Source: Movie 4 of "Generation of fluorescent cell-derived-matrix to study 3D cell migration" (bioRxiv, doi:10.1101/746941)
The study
The authors describe how to make a cell-derived matrix (CDM), a thin, soft, 3D gel of proteins secreted by cultured NIH3T3 fibroblasts over 8-9 days and left behind after those fibroblasts are lysed. Other cells are then plated on it, to study cell movement and matrix deformation in 3D.

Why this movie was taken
It is one of a set in which different cell types are filmed in the same kind of matrix; the caption gives this one as a mouse lymphocyte. No drug or genetic treatment is stated. It is a single greyscale transmitted-light panel with no fluorescent marker; the exact contrast method is not stated for this movie. The printed clock is in hh:mm and runs from 00:00 to 17:00 over 205 frames, so about 5 min per frame if evenly spaced. Scale bar 25 µm. The movie number comes from the file's caption and fits the file order, but no label in the frames confirms the cell type.

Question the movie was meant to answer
What does a cell of this type do in the matrix over many hours: does its position or shape change, and if so, how?

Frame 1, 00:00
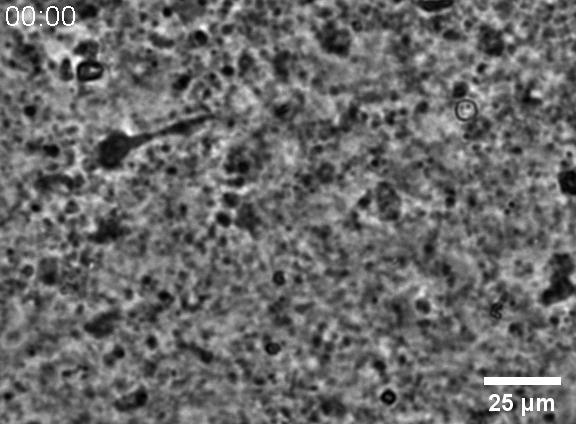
A single polarised cell, captioned as a mouse lymphocyte, starts the movie embedded in or lying on a soft matrix left behind by lysed fibroblasts. Its rounded body, about 11 µm across and probably holding the nucleus, tapers into one process roughly 25-30 µm long, so it already has a long axis. A resting lymphocyte is usually a sphere of 6-10 µm, so this cell is probably activated or migrating, although its shape alone does not confirm its type.

The matrix, in other work a mesh rich in fibronectin and collagens, appears here as granular texture. The dark granules and rings are probably fibroblast remnants or vesicles, and some larger dark bodies could be other cells.

In other 3D settings, lymphocytes move in an amoeboid way: actin polymerisation pushes the front, myosin II squeezes the rear, and weak adhesion lets them slip through pores at several µm per minute. Mesenchymal cells instead grip fibres through integrins and crawl far more slowly. The process could be a leading protrusion probing the mesh or a trailing tail still attached; one frame cannot tell which. The following hours test whether the cell travels, and whether its process leads, retracts or reorients.

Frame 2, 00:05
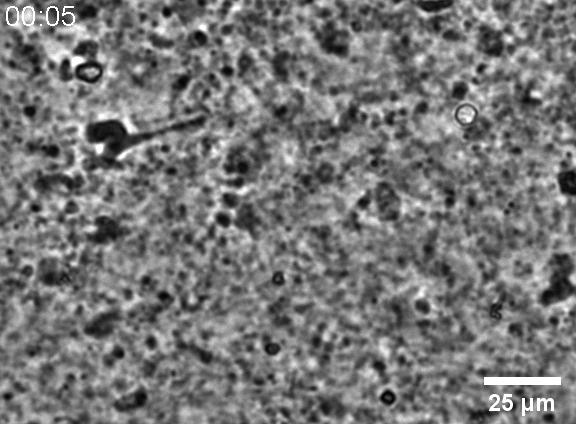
The cell has reshaped its body within five minutes while its long process stays in place, so it is actively remodelling its cortex but has not yet travelled. The rounded body now bends into a thick lobe about 13 µm long, pushed out on the side away from the process, and its edge has moved only about 3-4 µm. A lower part of the body still sits near its old position.

The process has thinned, losing the swelling along its outer half, and its tip has drawn back roughly 2-3 µm. Together these changes favour a trailing tail over a leading protrusion, though one interval cannot settle it. Actomyosin contraction is probably squeezing cytoplasm into the lobe, which either actin polymerisation or a pressure-driven bleb could be expanding. The bend suggests the lobe is passing around a local obstacle or attachment, but that is a guess. The lobe could also simply be a side-to-side probe that will withdraw.

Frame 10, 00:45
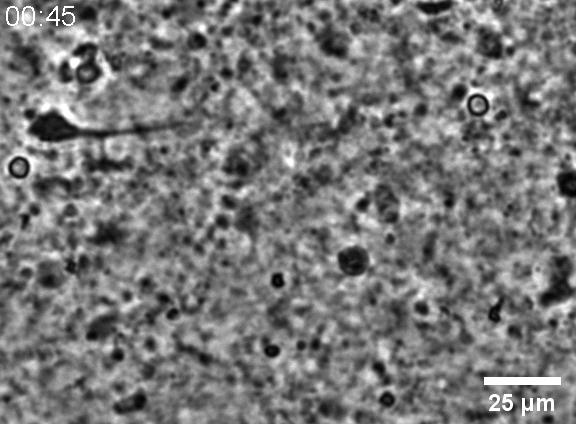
The cell is now migrating, with its body leading and its long process trailing, so the lobe seen at 00:05 was the new front rather than a side probe. By 00:20 the bent body has straightened into a spindle in line with the process. The front has advanced about 19 µm in 40 min, roughly 0.5 µm/min, with little gain in the last 5 min.

The tail tip has drawn in only 3-4 µm, so the tail has stretched from about 24 to 37 µm while thinning and fading at its end, though some of that fading could be loss of focus. The front is therefore outrunning rear release: the tip probably stays held by integrin adhesion or snagged in the mesh, while actin-driven protrusion and myosin II contraction carry the body forward. This speed is well below the several µm per minute typical of amoeboid lymphocytes elsewhere, and fits tail-limited movement.

A round body about 10 µm across has also appeared in the field, possibly an unattached cell settling into focus.

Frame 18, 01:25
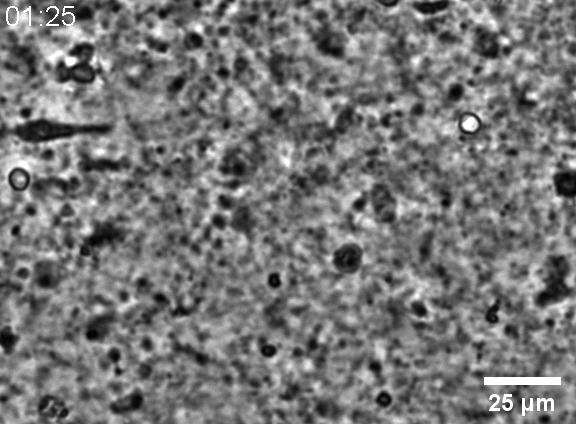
The cell has released and reeled in its rear, completing the step that lagged earlier, and now extends a new front process. At 00:50 a tapered protrusion pushed ahead of the body, and by 01:05 the front had reached the field's edge, hiding its further advance. The tail shortened slowly until 01:05, then drew in about 20 µm by 01:15 (roughly 2 µm/min) and almost stopped. It became thicker and blunter, as expected if its anchorage failed and its contents were pulled forward, probably by myosin II contraction after integrin detachment or the tip slipping free.

The body did not spring ahead when the tail came free: it had already gained about 7 µm by 01:00, then fell back, ending only about 2 µm forward. This weakens the earlier idea that the tail alone limited speed. The body has also slimmed from roughly 10 to 7 µm, so it may be squeezing its nucleus into a tight gap, or simply stretching along its axis; the mesh is not resolved well enough to decide.

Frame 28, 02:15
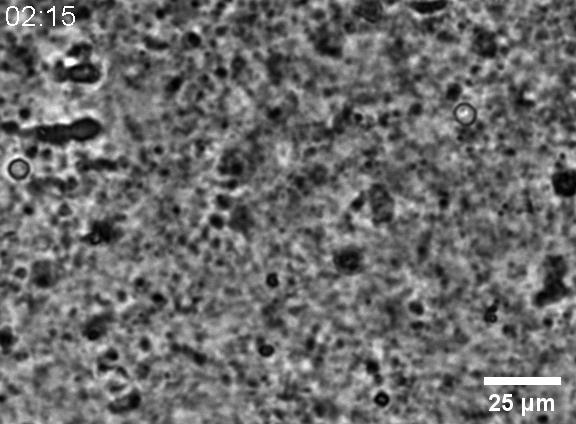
The cell has reversed its polarity, so its former tail end now leads. It first finished the old move: by 01:35 the rear tip had drawn in another 14 µm or so, while the body slid partly out of view. By 01:40 the rear was a short, thick stub, and the body then turned back. At 02:00 the stub carried a swollen, briefly branched tip, probably probing the mesh. The body closed up behind it by 02:05, in a jump of roughly 8 µm, and by 02:15 the tip had become a broad, rounded lobe behind which a thin process trails.

Actin assembly, or pressure flow into the stub, probably made this new front, with myosin II shifting to the opposite end. The cell may be retracing a track it already opened, or meeting an obstacle out of view. Front and tail are therefore temporary roles, not the fixed ones my earlier notes implied.

The nearby clustered body repeatedly changes outline and pushes out small lobes, so it is probably a cell, either blebbing or dying.

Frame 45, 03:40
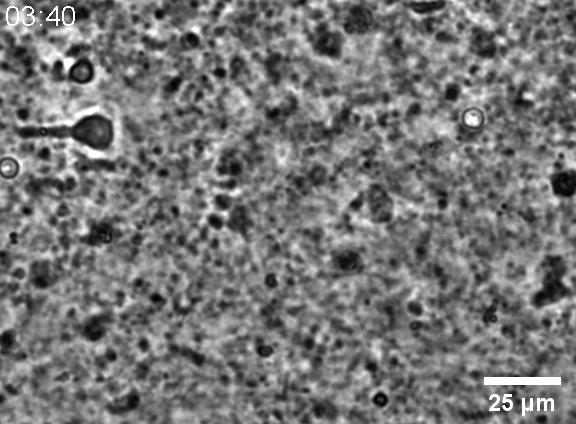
The cell keeps its reversed polarity overall, but after one false start and one large recoil. By 02:20 its bulk had slipped back about 10 µm, and by 02:30 a thin tip remained where the broad front had been, so the reversal seen at 02:15 was not yet settled. A lobed front reappeared by 02:45, and by 03:10 the bulk had moved about 22 µm forward, roughly 0.5 µm/min, close to its earlier pace.

The front then turned oblique and gained another 8 µm or so by 03:20, before front and bulk recoiled about 22 µm in 10 min along the held tail. A front that lost its grip while actomyosin tension pulled toward the anchored rear would explain this fast return. By 03:40 the bulk has regained about 9 µm and is a rounded body about 11 µm wide with a tail about 18 µm long, whose end has drawn back into view. The wider body suggests relief from confinement or weaker grip, though the mesh is not resolved.

A small ring overlapping the tail stayed within about 1 µm throughout, so it is probably a matrix remnant, and the matrix there was not visibly dragged. The neighbour alternates between round and elongated outlines, so it is probably still an active cell.

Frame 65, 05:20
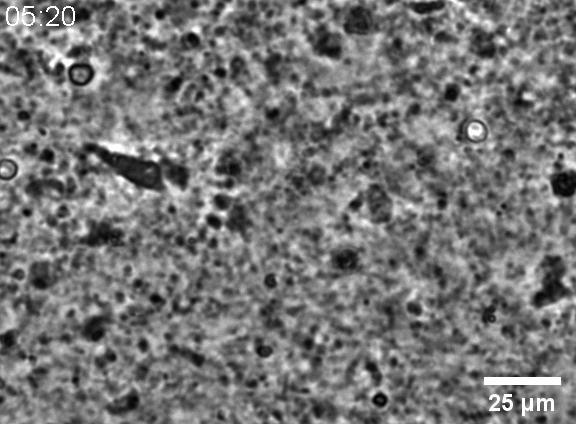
The cell has taken a new, oblique heading, freed its tail in one jump, and now works its bulk toward a lobe that slipped ahead. The bulk advanced about 21 µm by 04:10 (0.7 µm/min) while its tail stayed stretched to near the field's edge. Between 04:10 and 04:15 the rear snapped in by about 19 µm, nearly 4 µm/min, as expected when myosin II tension exceeds rear anchorage, and a thin process probed ahead. By 04:20 that process had swollen into a lobe, joined to the body by a narrow neck.

The body then fell back about 11 µm by 04:30 and closed up again, so by 05:20 it is hardly farther than at 04:10; the lobe's leading edge has stalled since about 04:45. Cytoplasm probably passed a tight gap first, with the stiffer nucleus held behind and pushed by myosin II. However, the neck shifted about 7 µm forward before stopping around 05:05, so a fixed pore alone cannot explain it. The link across the neck is now unclear, the lobe may lie slightly out of focus, and a second cell is not excluded.

The neighbour turned pointed, then oblong, then round again, so it remains active.

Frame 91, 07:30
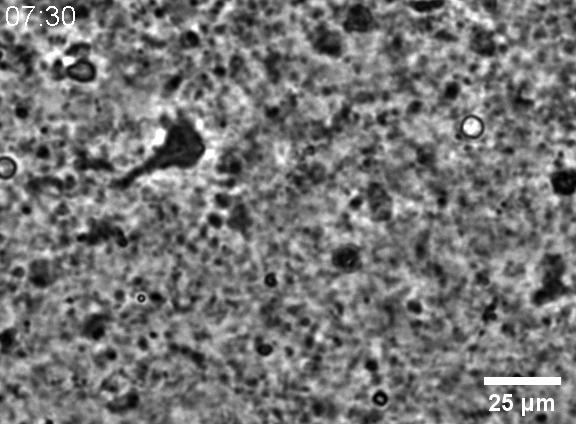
The cell has abandoned its oblique route, gathered itself up and repolarised on a new heading. By 05:40 its rear end had pushed back about 6 µm and swollen into a bulb, while the leading lobe faded. By 06:05 the lobe was prominent again and the rear had thinned, so both ends were probably competing for cytoplasm and actin assembly. The rear then let go abruptly, drawing in about 20 µm between 06:20 and 06:25, probably through myosin II contraction once its anchorage failed.

The bulk moved only a few µm from 06:25 to 07:10 as the cell compacted. It then spread unevenly, carrying a pale rounded lobe about 8 µm across on its flank from 07:15 to 07:25, and advanced about 12 µm by 07:30 (roughly 0.6 µm/min) behind a broad, irregular front. Its tail tip stayed near the compact cell's former rear edge, so the tail was drawn out from a held point, not newly extended.

A narrow neck at 06:05 supports my one-cell reading, but the overlapping outlines at 06:25 and the separate-looking lobe at 07:15 leave a second cell possible. The neighbour keeps reshaping without travelling, as a living, anchored cell might.

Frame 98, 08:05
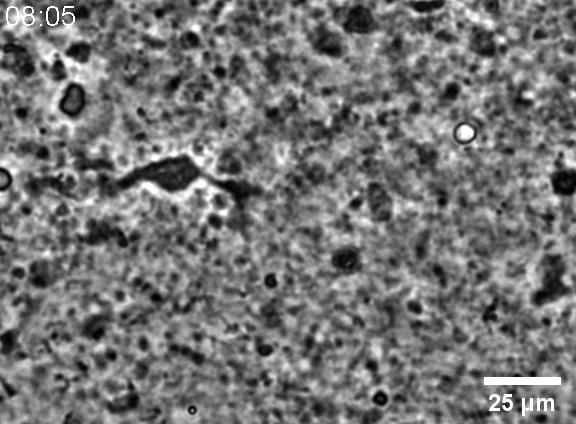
The cell has abandoned the broad front it had at 07:30 and now extends from two opposite ends, with little net travel. At 07:35 a second process emerged from the body's flank while the old front narrowed. By 07:40 that front was only a knobbed stalk, and by 07:50 it was gone. Actin assembly and cytoplasm were probably redirected to the new process, with competing protrusions choosing the path.

The body was drawn back about 9 µm by 07:50, into line between the old tail and the new process, then nearly stopped. The process reached roughly 20 µm, thin at its base, with a thick tip that branched or turned by 07:55. The tail end stayed within a few µm and swelled into a bulb at 08:00 that shrank by 08:05, so it may still compete as a front. Opposing pulls from two anchored ends would explain the stall.

The neighbour left its dark companions behind and moved about 9 µm in the last 5 min, so my "anchored" reading no longer holds; it may be crawling or drifting loose.

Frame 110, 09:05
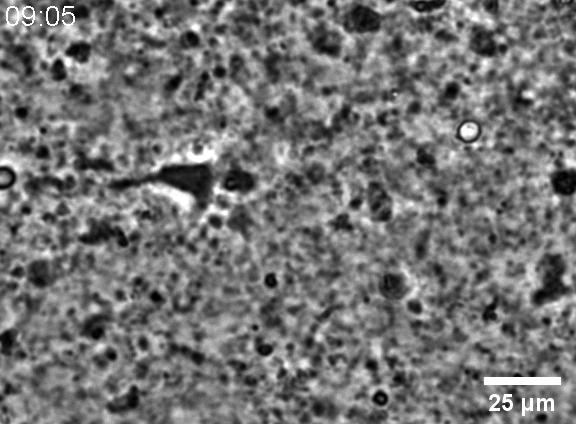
The cell stays held at its rear while it tries out fronts, then spreads a broad one and creeps forward. Its process first reached several µm farther at 08:10, then drew back about 9 µm between 08:20 and 08:25, becoming shorter and thicker with a forked tip, as if cytoplasm had flowed into it; by 08:35 it had narrowed behind a swollen end. A bump on one flank at 08:45 gave way to one on the opposite flank at 08:50, and both were gone by 08:55. The body gained only about 5 µm, mostly after 08:45, and the tail tip stayed within 2-3 µm, so the tail thinned under tension, probably by integrin anchorage or snagging.

At 09:05 a gap of about 3 µm separates the roughly 13 µm wide front from the swollen end. The end may be a pinched-off fragment, a lobe with an unresolved link, or a second cell, so my 08:05 reading of one continuous process is less secure.

The neighbour left its place by 08:10. If the similar bodies near the field's edge at 08:10 and from 08:25 to 08:45 are it, it covered about 25 µm in some 5-min intervals, roughly 5 µm/min, as expected of an amoeboid lymphocyte, but drift would also explain this.

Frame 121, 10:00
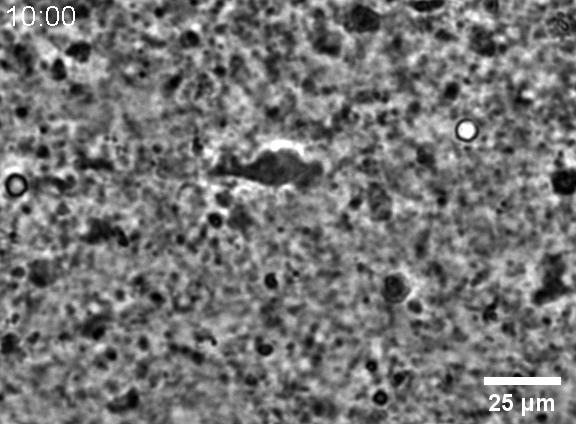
The cell has broken its stall by linking up with its front, then pulling its body through and releasing its rear. A neck bridges the former gap by 09:25, and body and end had merged by 10:00. This favours one cell with an unresolved link over the fragment or second cell I suggested at 09:05.

The tip advanced about 13 µm by 09:30 while the body hardly moved and its broad front narrowed into the neck. The body then covered roughly 30 µm in 30 min, accelerating. The tail tip stayed held until about 09:45, then drew in some 30 µm by 10:00, about 2 µm/min. Probably the new front gained grip, myosin II pulled the body forward, and rear anchorage failed as tension rose. Granules beside the path stayed within about 0.5 µm, so the cell passed without visibly dragging the matrix there.

A smaller, compact body, probably a cell, entered at the field's edge by 09:20, barely moved until 09:35, then travelled about 17 µm in 5 min and left.

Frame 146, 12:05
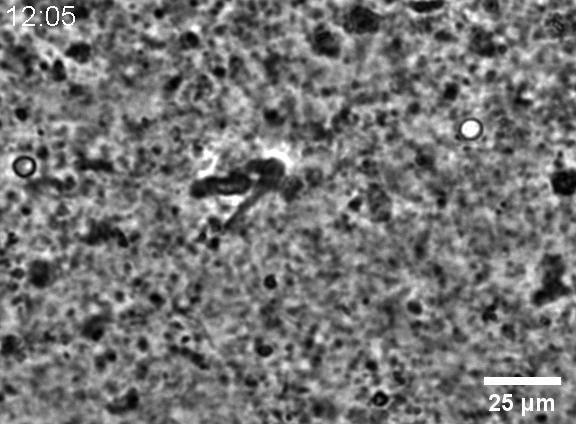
The cell has stopped travelling, rounded up and very probably divided. Its front was withdrawn by 10:10 and its rear stub by about 10:35, leaving a smooth sphere about 15 µm across at 10:40. By 10:45 a waist splits it into two lobes, and at 10:50 a clear gap separates two bodies, each roughly 12 µm across. Taken as spheres, their volumes add up to about that of the parent, as expected of division; one small cell hiding behind another would not make a 15 µm sphere. In other cells a tensile actomyosin cortex and reduced adhesion round the cell for mitosis (PMC7125961, PMC10104879), and an actomyosin ring then splits it. Chromosomes are not resolved, so mitosis is inferred from shape and timing.

The pair touched or overlapped again by 11:00. One presumed daughter had stretched out a process nearly 20 µm long by 11:25, whose tip has since held within 2-3 µm, suggesting anchorage. The other stayed rounded until about 11:30, and the two overlapped heavily from 11:45. By 12:05 one is a 20 µm rod, as expected if each is re-spreading and repolarising. The overlap makes it unsafe to say which is which.

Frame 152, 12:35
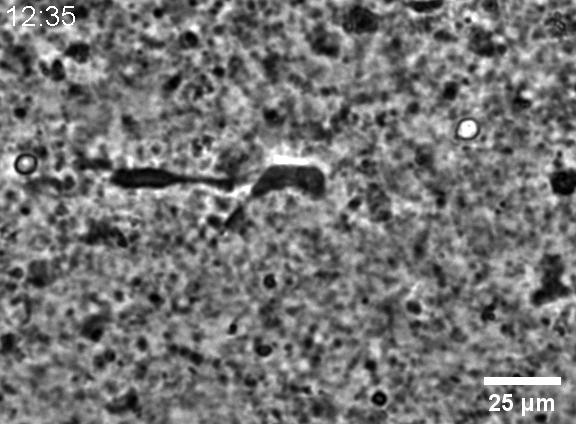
The two presumed daughters have separated and now crawl in opposite directions, each with its bulk leading and a thin tail behind. The rod-shaped one went first: its front gained about 21 µm between 12:10 and 12:25 (around 1.4 µm/min, faster than most earlier advances), then almost stopped. Its rear stayed near the old contact site, so the cell has stretched to about 40 µm. The other advanced about 14 µm from 12:20 to 12:30 and then paused. The tip of its process held within 1-2 µm, so the process first seen at 11:25 now acts as an anchored tail.

Until 12:20 an arm joined or overlapped the two. By 12:30 it had thinned to a fine thread across the gap, which is barely discernible at 12:35. Opposite traction after division, which in other cells helps sever the intercellular bridge, would draw out such a thread; a retraction fibre would look similar. Two unrelated cells repelling on contact could also part this way, but the single body that split at 10:45 makes division the better reading.

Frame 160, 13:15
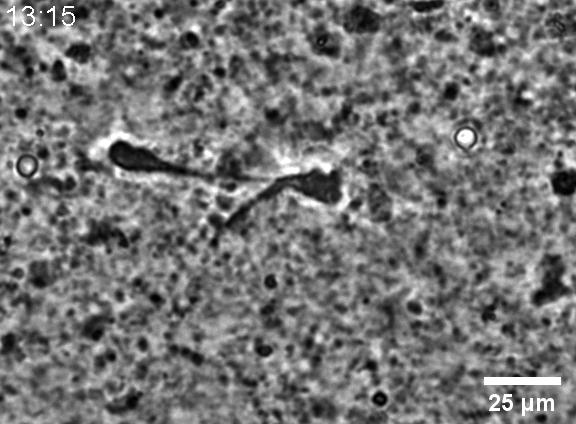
Both presumed daughters are straining against held rears, so they reshape and change heading while gaining little ground. One advanced its front about 11 µm by 12:45, its bulk packed into a compact oval ahead of a thin tail at 12:50. By 12:55 most of it had recoiled about 16 µm from that farthest point, with only a faint extension left ahead. It recovered by 13:00 and had spread a broad, irregular front by 13:15, a net gain of about 5 µm. Its tail tip stayed within about 1 µm, so the front probably lost grip and cortical tension pulled the body back toward the anchored rear.

The other cell bent its front sideways from 12:40. By 13:15 it had gathered into a bulb, displaced about 8 µm sideways but hardly forward, as if actin assembly had shifted to a new flank.

A fine thread runs from this cell's tail to its partner, clear at 12:40-12:50 and again at 13:15, while both cells changed shape. A persistent intercellular bridge would fit recent division, although a retraction fibre or simple overlap could look the same.

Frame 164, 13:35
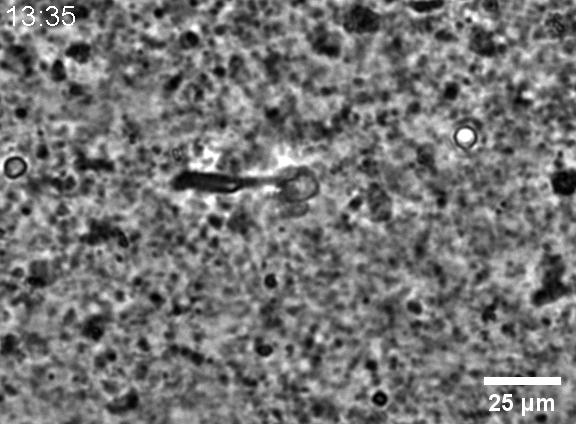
One presumed daughter has lost its grip and recoiled, while its partner has contracted and turned pale. The first cell's front held until 13:20, then snapped back about 17 µm by 13:25 and a few µm more by 13:30, faster than most earlier advances. It recoiled along its tail toward the contact site, as expected if front adhesion failed under cortical tension. It is now a compact rod still joined to, or overlapping, its partner.

The partner pushed out a pointed front about 7 µm by 13:20. By 13:25 its tail had faded midway, leaving a short piece at the anchored tip that later blurred, so the tail probably tore or drained rather than sliding free. The body then contracted and paled, and by 13:35 is a ghostly ring about 13 µm wide with a faint lobe beside it. A large fluid-filled bleb, whole-cell swelling or membrane rupture with leakage of dense cytoplasm would each cause such a sudden loss of contrast, and a move out of the focal plane could too. The surrounding matrix stays in focus and the ring is sharply outlined, but no marker tells a living cell from a dying one here.

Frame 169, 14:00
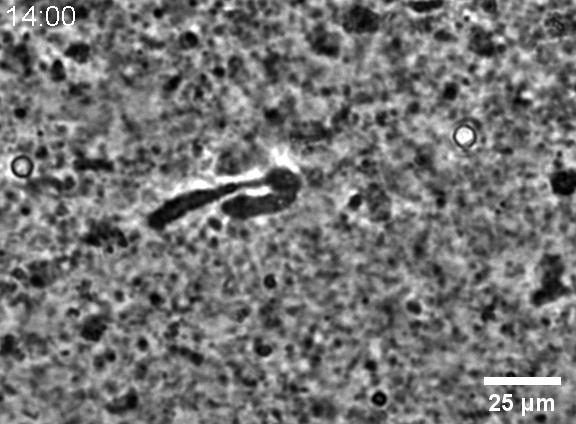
The pale partner is alive: it has regained its dense body and is re-extending. Its ring shrank to a clear bulge beside a denser lobe by 13:40, and was last distinct at 13:45. An oblong body then darkened steadily through 14:00. The ring was probably a bleb, where the membrane lifts off a contracted cortex and fills with organelle-poor fluid until a cortex reforms beneath it and pulls it back. Blebs usually retract within 1-2 min (PMC4632591), so one 13 µm wide lasting about 10 min would be unusually large and slow; swelling, or a shift out of focus and back, could also explain the pallor.

By 14:00 an arm about 25 µm long doubles back from a rounded bulb near the contact site, its tip having gained roughly 8 µm in 10 min. The other presumed daughter spread a broad front with a side spur by 13:40, then turned and advanced about 15 µm obliquely overall. Its thinned tail still meets or overlaps the bulb, so the two may still be tethered. Both now head roughly the same way, no longer oppositely.

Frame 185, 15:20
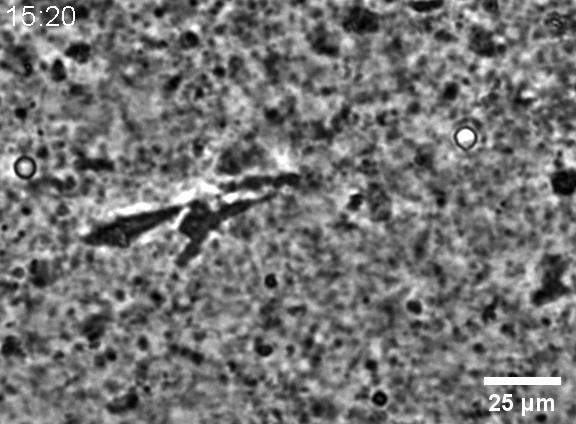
Both presumed daughters are travelling the same way, but one holds a straight course while the other probes sideways. The first cell's front gained about 7 µm by 14:15, almost stalled beside a dark clump until 15:05, then advanced some 11 µm by 15:20, although overlap with the clump may exaggerate that last gain. Its tail end stayed within 1-2 µm at the old contact site, so the cell is drawn out against a held rear. The tail narrowed to a neck at 14:55, refilled, and was continuous at 15:15; the apparent gap at 15:20 lies where the partner's body presses close, so overlap explains it better than tearing.

The second cell formed competing lobes from 14:15. One swung to its flank behind a narrow neck by 14:55, and by 15:20 the bulk had closed up, about 19 µm along, with a pointed process. Actin assembly probably selected this branch, with myosin II drawing the body in.

The bulb at the contact site now appears to lie on the first cell's tail, with the partner's tail ending beside it, so the case for tethering weakens.

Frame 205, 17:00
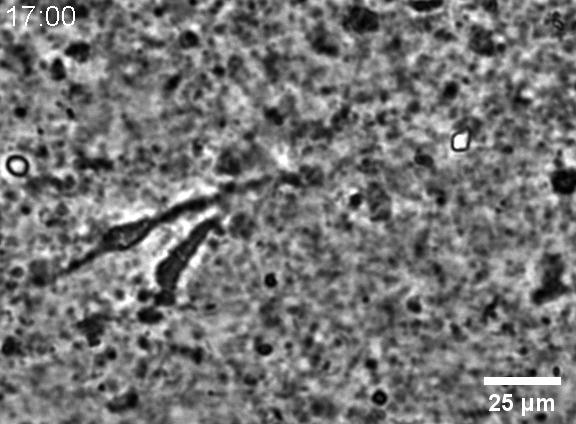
The presumed daughters now diverge: one stretches against its held rear while the other frees its tail and moves on. The first cell's front bent sideways by 15:35, realigned by 15:55, paused as a knob, then thinned and reached about 7 µm farther by 17:00. Its swollen body, probably holding the nucleus, stayed within 3-4 µm. Its tail was continuous until 16:25; by 16:30 the outer part had drained to a thin, beaded thread running to the old contact site, as if cytoplasm had been drawn toward the body while the end stayed anchored.

The second cell rounded up by 15:55, then moved its bulk about 12 µm into a new front by 16:10, probably through myosin II contraction. Its tail released between 16:25 and 16:30, drawing in about 17 µm (over 3 µm/min) and leaving no visible link to its partner. By 16:45 it had filled a round leading bulb about 12 µm wide, which then emptied back by 16:50, leaving a dark piece where its tip had been, either shed or attached by an unresolved link.

Over 17 hours, the cells advance, stall and repolarise, their rears often anchored. A spread of roughly 80 µm, counting the thread, is unusual for a lymphocyte, and its cell type remains unconfirmed.

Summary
A cell in the fibroblast-derived matrix moves by extending a front, pulling its body forward and releasing its rear, probably through actin assembly, integrin grip and myosin II contraction. These steps are often out of phase. Fronts usually creep at about 0.5-0.7 µm/min, whereas held tails let go in jumps of about 20 µm within 5-15 min, and fronts that lose grip recoil as fast. The cell set off body-first (00:05-00:45), reeled in its held tail by 01:35, then reversed so its old rear led, but recoiled about 22 µm by 03:30. From 03:40 to 09:05 it tried several headings, with competing protrusions and long stalls. It then covered roughly 30 µm in 30 min as its tail came free (09:30-10:00).

It rounded to a 15 µm sphere by 10:40 and split into two similar bodies by 10:45-10:50, very probably by division. The presumed daughters first crawled apart (12:10-12:35), strained against held tails and recoiled, then headed roughly the same way by 14:00. Their visible contact ended by 16:30. At 17:00 one spanned roughly 80 µm, including a thin tail thread, and the other was compact.

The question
The movie answers this partly. Both position and shape change, repeatedly: the cell is tapered with one long process at 00:00, lobed and reversed at 02:15, broad-fronted with a held tail at 09:05, two tailed cells at 13:15, and one long and one compact cell at 17:00. Movement is intermittent and often reversed: despite long excursions, the presumed daughters' bodies end only about 30 and 45 µm from the starting position. By contrast, the NIH3T3 fibroblast of the companion Movie 2 kept up roughly 1 µm/min for over 2 h in the same kind of matrix.

Early excursions out of view, overlaps and a single imaging plane limit the track. One cell, or one probable family, without a marker cannot establish what lymphocytes in general do, and molecular causes were not tested.

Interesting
1. The cell very probably divided in the matrix: a single sphere became two bodies of matching total volume within 5-10 min. Its presumed daughters then overlapped or stayed thinly linked for hours. A lasting intercellular bridge could constrain their paths. I am fairly confident of division, much less of a bridge. Histone and membrane reporters plus midbody staining would test both.

2. One presumed daughter paled into a ring about 13 µm wide at 13:35, then regained a dense body by 14:00. This could be a large bleb reversed by cortical repair, although blebs usually retract within 1-2 min (PMC4632591), temporary swelling or a focus shift. The recovery is clear, its cause uncertain. Z-stacks with actin, membrane and viability reporters would separate these.

3. The cell's anchored tails, slow advances and great stretch look more adhesive than typical T-cell migration in 3D matrix, where the trailing uropod is only about 3-5 µm long and mean speeds can reach 15 µm/min (PMC2276041). Yet granules beside the path shifted by less than about 0.5 µm as the cell passed at 09:30-10:00. This could reflect an activated lymphocyte, another leukocyte or a surviving fibroblast; confidence in its identity is low. CD45 and lineage staining, integrin blockade and fluorescent-matrix traction imaging would test it.

